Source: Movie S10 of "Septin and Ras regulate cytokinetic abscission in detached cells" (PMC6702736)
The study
The authors work with cultured human BJ fibroblasts (hTERT-immortalised, non-transformed) and BJ lines expressing SV40 large T antigen with or without oncogenic HRas. They examine how cells complete or fail cytokinesis when attached or detached, and what happens to cells in the following cell cycle.

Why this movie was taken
It belongs to the attached-cell experiments on BJ cells. Mitotic cells, at various stages of mitosis, were collected by shake-off, plated on fibronectin and given 0.5 µM cytochalasin D, an actin polymerisation inhibitor used here to induce bi-nucleation, for 1 h. They were then followed for about 25 h without drug. The movie is a single transmitted-light (phase contrast/bright field) view with no fluorescent marker. Four cells are marked with red arrows in the first frame. The printed clock runs from 0:00:00 to 25:35:00, about 5 min per frame; whether zero is exactly drug washout is not stated. Scale bar 50 µm.

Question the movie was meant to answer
After a brief cytochalasin D treatment, how does cytokinesis end in each marked cell, and does the cell or its progeny enter another mitosis?

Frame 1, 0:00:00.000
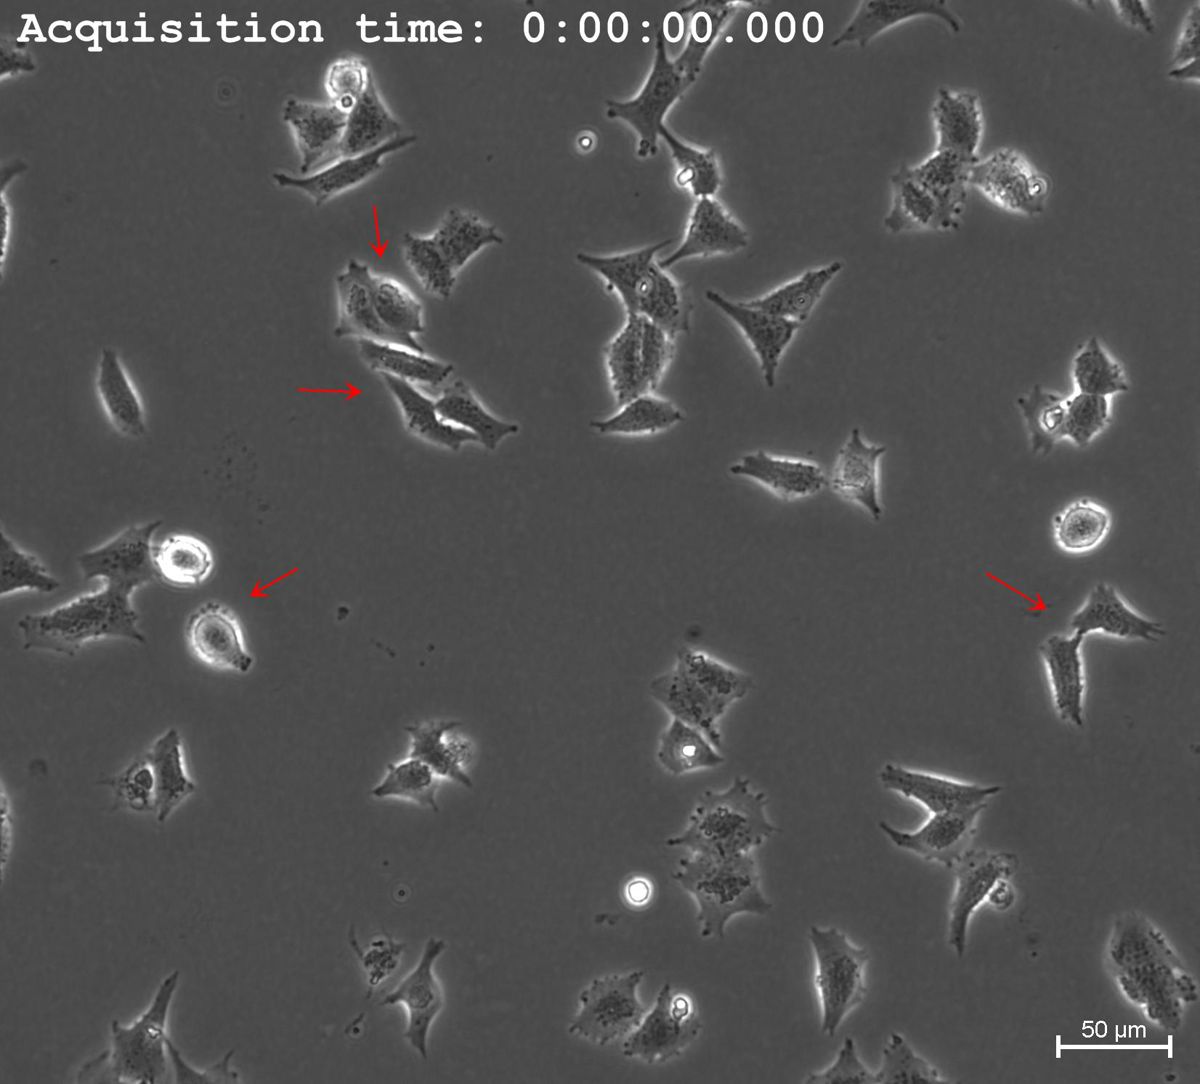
These BJ fibroblasts were collected in mitosis, so most are now at or just past the point where one cell should become two. Normally an actomyosin ring, positioned by the anaphase spindle, pinches the cell down to a thin intercellular bridge packed with microtubules around a midbody. Adherent daughters then spread on fibronectin through integrins, crawl apart and sever the bridge by ESCRT-driven abscission. Cytochalasin D caps actin filaments and blocks their growth, so cells caught before or during furrowing can fail to divide and keep two nuclei, while cells further along may still finish. The experiment asks which outcome each marked cell reaches, and whether it or its progeny divides again.

Actin function already seems largely restored or was never fully lost, because most cells are flattened with pointed protrusions. Many sit as touching pairs, probably sisters; the marked pair at the right meets only at a narrow contact, which could be a persisting bridge or a furrow that has not closed, since phase contrast cannot show whether their cytoplasm is continuous. Two marked pairs lie in the upper left. In the upper one, two bodies with separate nuclei are pressed broadly together; in the lower one, a deep cleft leaves the bodies joined over a short stretch. The marked cell at the left is still rounded and phase-bright with one tapered end, suggesting late or delayed mitotic exit, or slow respreading.

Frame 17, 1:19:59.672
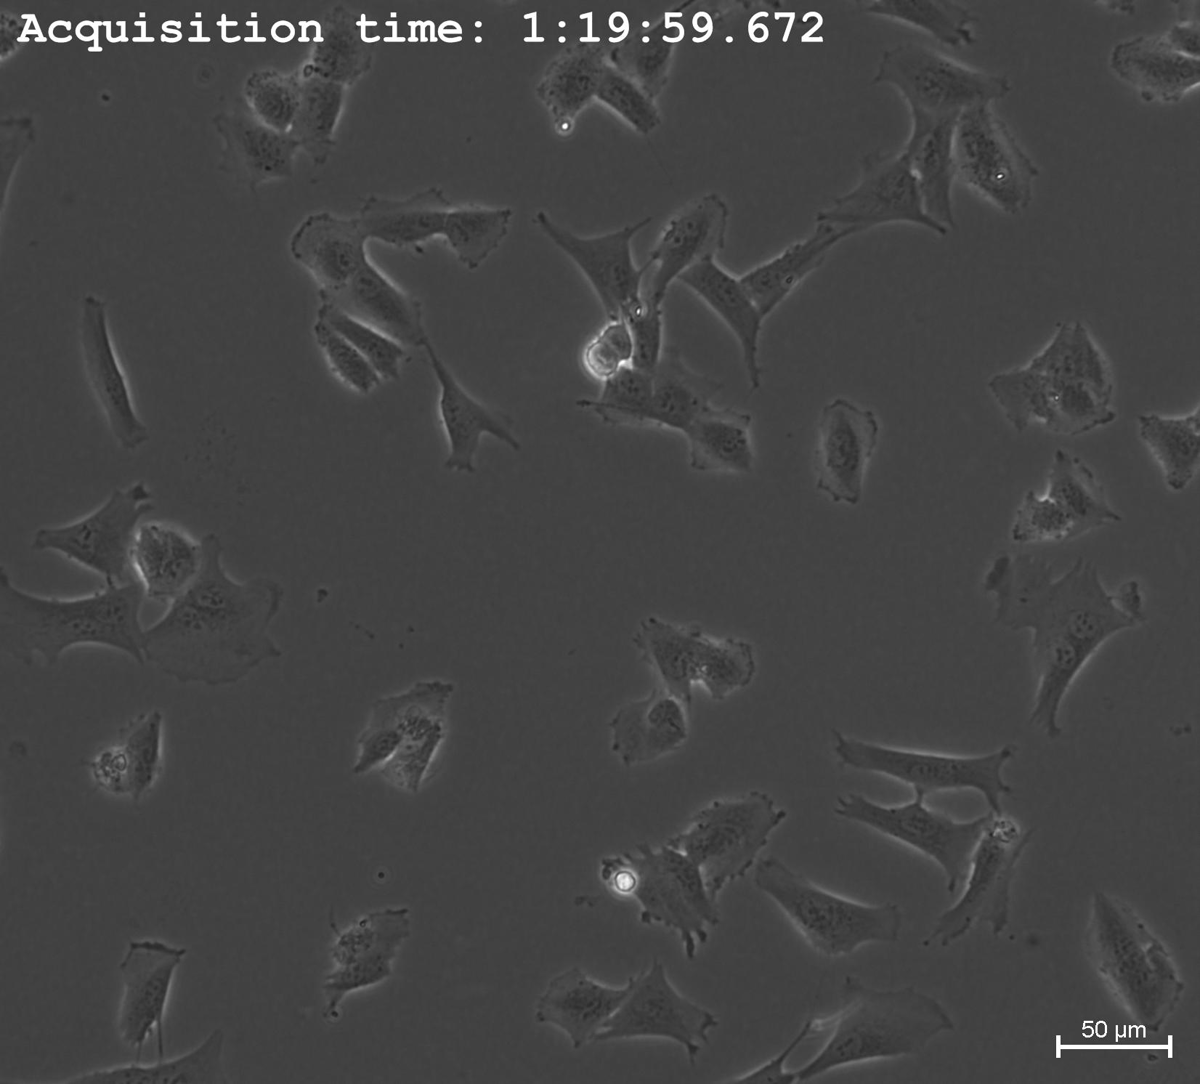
Actin assembly is clearly working again, yet it rescues division in some cells and not in others. The marked rounded cell on the left spreads evenly behind a ruffled lamellipodium within 15 minutes, then flattens into one very broad cell with no furrow. By 1:20 two adjacent nuclei appear in its single body, so it has probably left mitosis undivided and binucleate.

The marked pair at the right stays narrowly joined until about 25 minutes, but by 40 minutes is one three-pointed cell, and by 50 minutes two round nuclei with clear nucleoli lie side by side in the same spreading body. The connection was therefore an open furrow that regressed, probably because its cortex was not yet stably anchored at a midbody.

By contrast, the unmarked round cell just above cleaves between 25 and 40 minutes and its daughters respread, so a contractile ring can still form and close here. Of the marked upper-left pairs, the lower one pulls apart: a thin strand still links the bodies at 1:05, and one member then migrates off on a long tail. The upper pair remains in contact, each member with its own nucleus; abscission cannot be confirmed in either.

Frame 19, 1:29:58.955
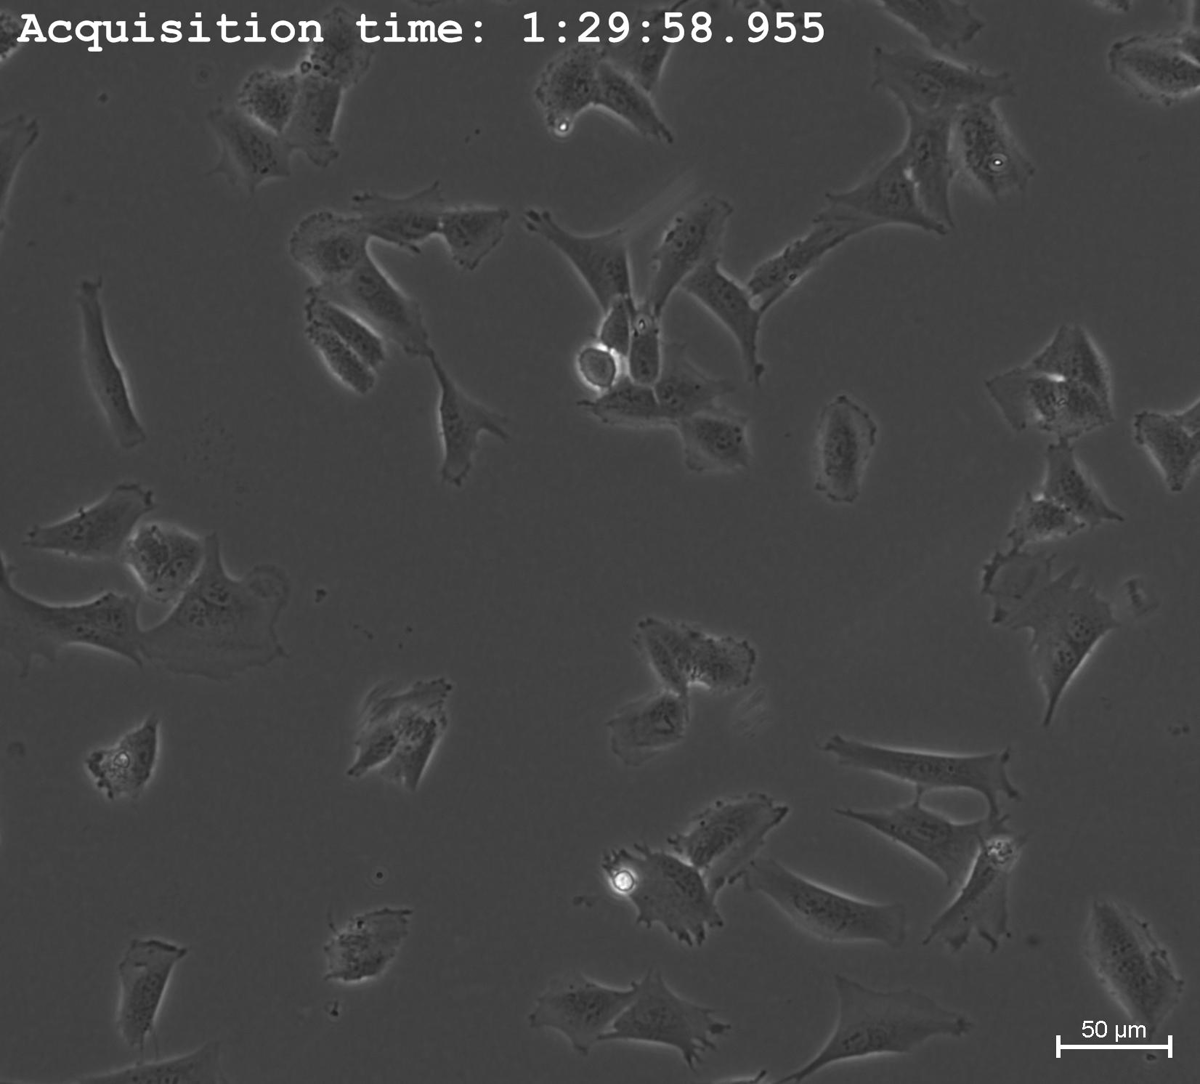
Another unmarked cell appears to complete its furrow, this time in the central cluster. A round, phase-bright body furrows at 1:20 and is two smaller bodies with a bright cleft between them by 1:25. By 1:30 the lower one is still round while the upper one has darkened and flattened among its neighbours. The likely cause is a recovered actomyosin ring pinching the cell in two, followed by faster respreading of one daughter. A closed furrow is not yet abscission.

The marked cells hold their fates. The broad left cell and the three-pointed right cell each stay single, with two nuclei in one body and no new furrow. Both keep remodelling their edges, and the right cell's rear tail draws in slightly, so adhesion turnover and protrusion proceed normally in these binucleate cells. The migrating marked cell at upper left advances slightly but remains tethered by its thin tail, which could be a stretched bridge or an ordinary trailing adhesion.

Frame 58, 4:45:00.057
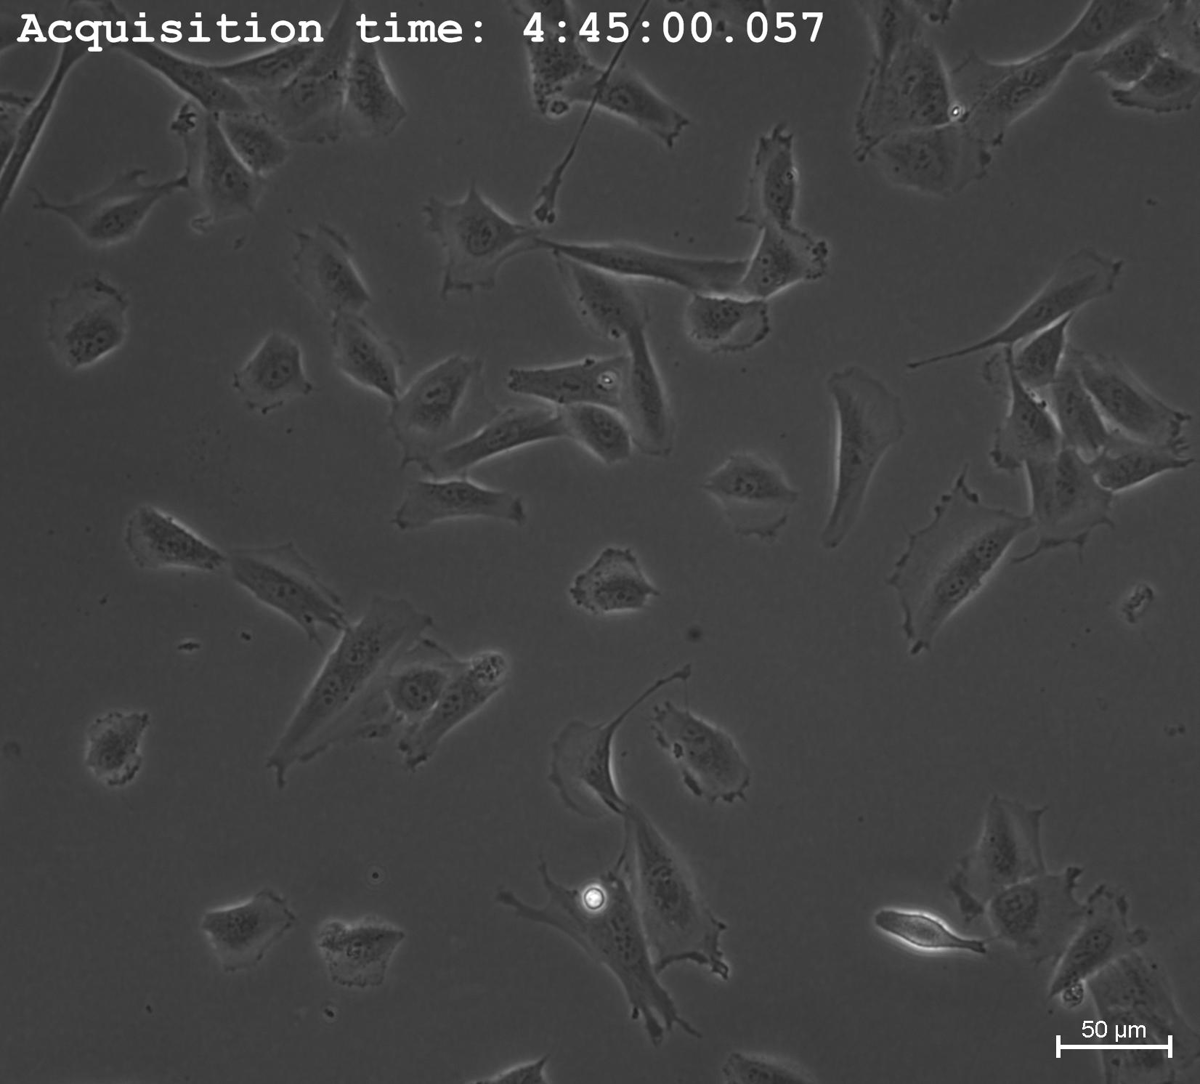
The fibroblasts are now behaving like migrating interphase cells. Recovered actin polymerisation drives protrusion while myosin contraction and adhesion release pull in their rears, so many touching groups loosen or rearrange. The upper marked pair at upper left finishes dividing by this test: its two members narrow to a point contact by 2:40 and are apart by 2:50, each crawling off with a single nucleus, which fits completed abscission. The tethered member of the lower pair loses its tail by 1:35 and becomes compact, then respreads; release of a trailing adhesion would look the same, but both bodies are now independent cells.

The marked right-hand cell stays single and reshapes from three-pointed to broad to elongated with two nuclei side by side throughout. The broad left cell also shows no furrow; it narrows, migrates away from its original site and keeps one undivided body, showing that failed division does not prevent polarisation.

None of these cells shows a convincing new mitosis. The spindle-shaped cell at the lower right was flat and elongated before drawing in and brightening; it may be losing adhesion or beginning premitotic retraction. The bright cell in the central cluster has flattened by 2:00, consistent with post-mitotic respreading.

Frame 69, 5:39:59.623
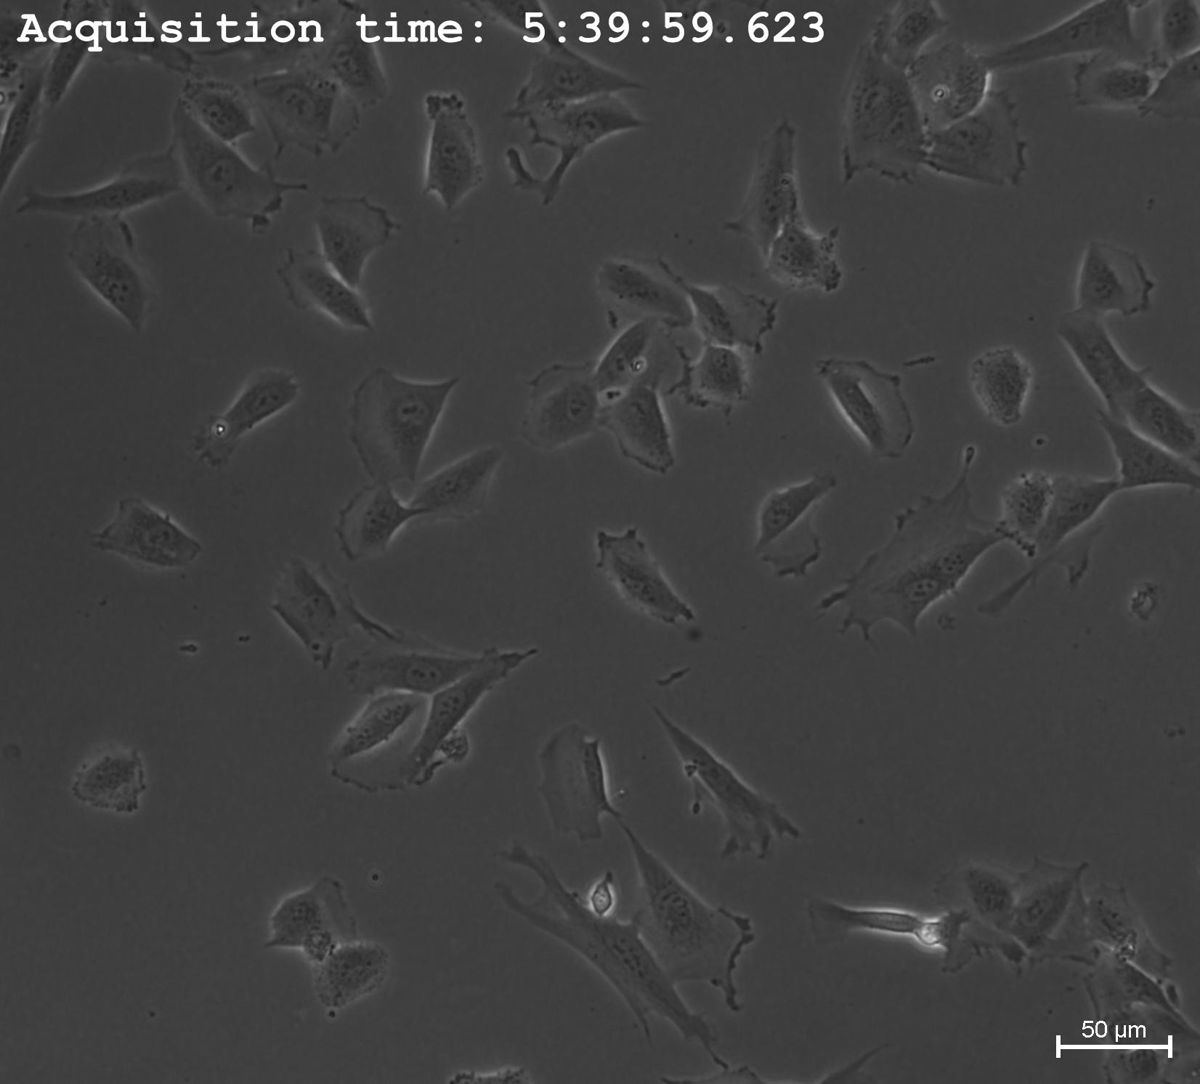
An unmarked fibroblast at the lower right has gone through mitosis, showing that a full round of rounding and furrowing works hours after drug removal. It draws up into a phase-bright sphere by 4:55, elongates by 5:10, as in anaphase, and is two equal round daughters by 5:15, so the ring closes within about five minutes. By 5:40 one daughter has stretched away from its neighbours while the other stays brighter and more compact, still touching it, so abscission is unproven. Its earlier drawing-in was therefore mitotic rounding. About five hours is too short for a full fibroblast cycle, so it was probably collected in interphase along with the mitotic cells.

The marked right-hand cell is now very broad, and its two nuclei lie well apart in one undivided body. It extends new protrusions but does not round. The marked left cell has joined two neighbours and also stays undivided.

Elsewhere, a migrating cell sheds a scrap of its tail by 5:40, probably because rear adhesions held while contraction pulled the body forward.

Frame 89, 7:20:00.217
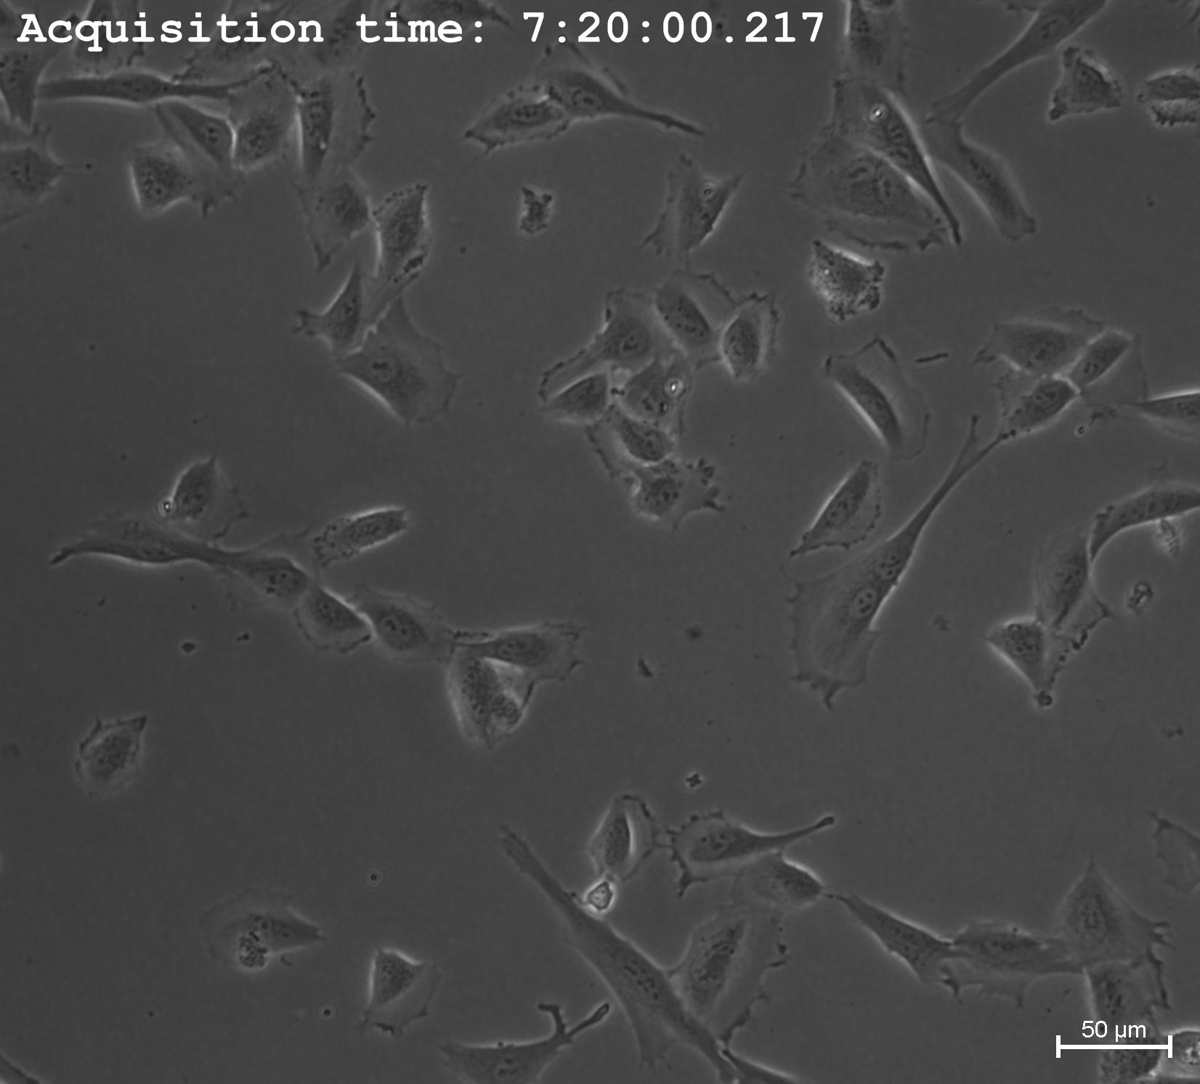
The fibroblasts remain in migratory interphase, and none sampled here clearly enters a new mitosis. The right-hand binucleate cell converts its many competing protrusions into one axis: by 6:45 it is elongated, and by 7:05 its long thin process reaches the neighbours above. Both nuclei still lie in the undivided body, so one actin and microtubule system can polarise around two nuclei. The marked left cell stays beneath its neighbours as one undivided body.

Near the lower right, the daughter stretched after the 5:15 division thins and loses its brightness by about 7:05, as expected when a post-mitotic cell respreads.

Some touching cells part. A pair at upper centre-right pulls to a narrow junction at 6:15–6:30 and is apart by 6:45, and the lower-left pair separates by 7:20. Either could be late abscission, but two initially separate cells nearby also meet and part by 7:05, so separation alone does not prove it.

A cell at upper centre leaves its bulbous tail behind by 6:45. That fragment still has an irregular edge, and is probably an anucleate piece of cytoplasm severed by traction.

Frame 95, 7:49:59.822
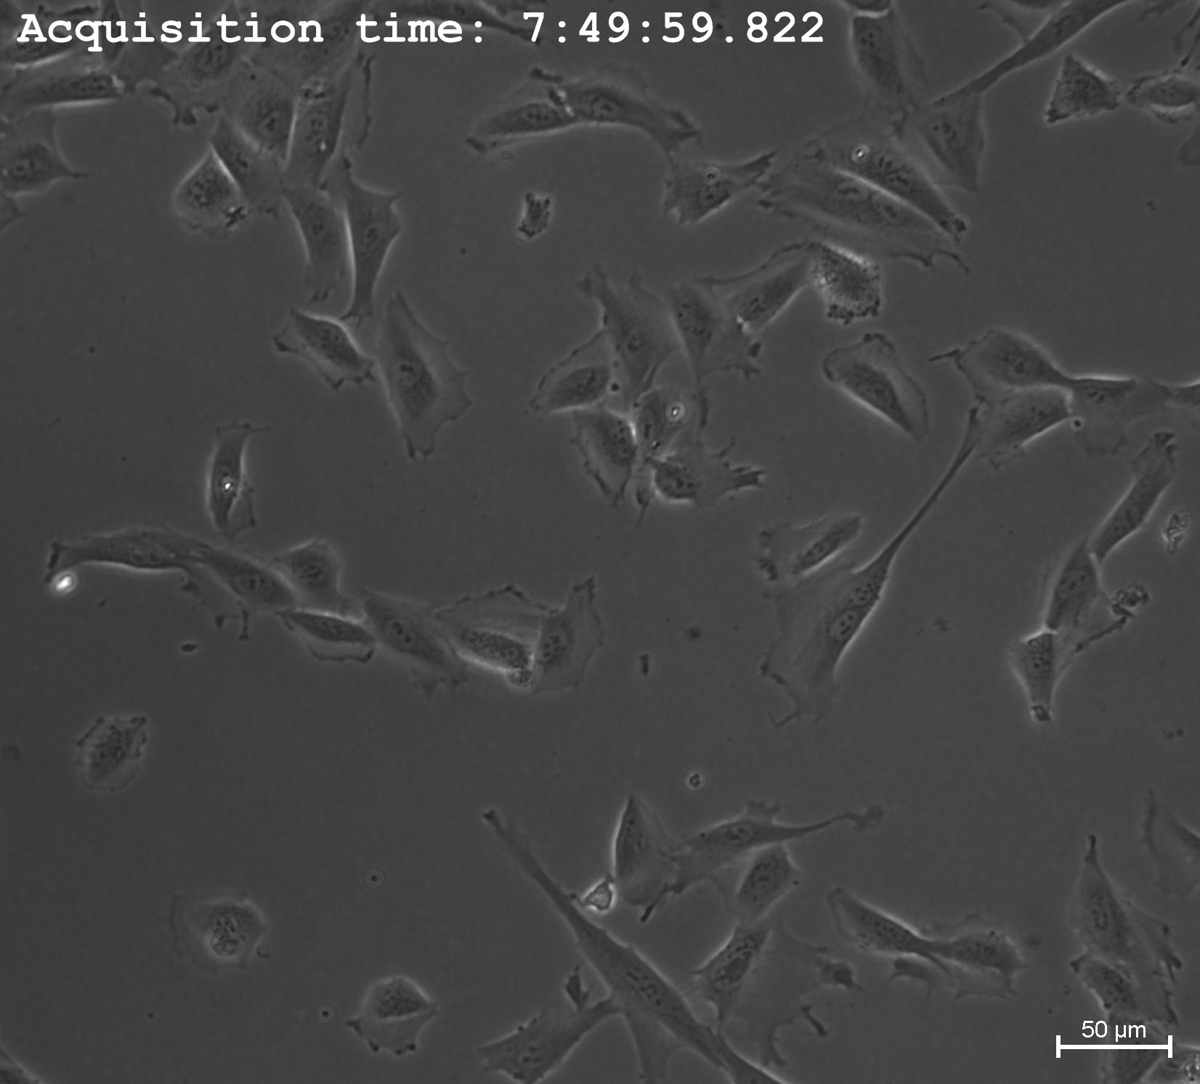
The fibroblasts stay in interphase and keep trading contacts as protrusion, contraction and adhesion turnover move them; none rounds up or furrows. The small bright body that reaches the left end of the chain drifts in from outside the field from 7:35, so it is probably a floating cell or fragment, not a mitotic cell.

Just above the chain, one cell loses its broad side lamella and elongates by 7:30, then hangs by a thin lower end before pulling nearly free by 7:50. Its neighbour does the opposite, shortening and joining the chain. At the lower right, a touching pair leaves its neighbours on both sides yet stays joined at a narrow waist, which could be adhesion or an unsevered bridge.

The binucleate right-hand cell keeps its long axis and its contact above while its lower lamella spreads sideways, so its polarity is holding. At the lower left, a fan-shaped cell becomes nearly circular but stays flat, suggesting lost polarity, not mitotic rounding.

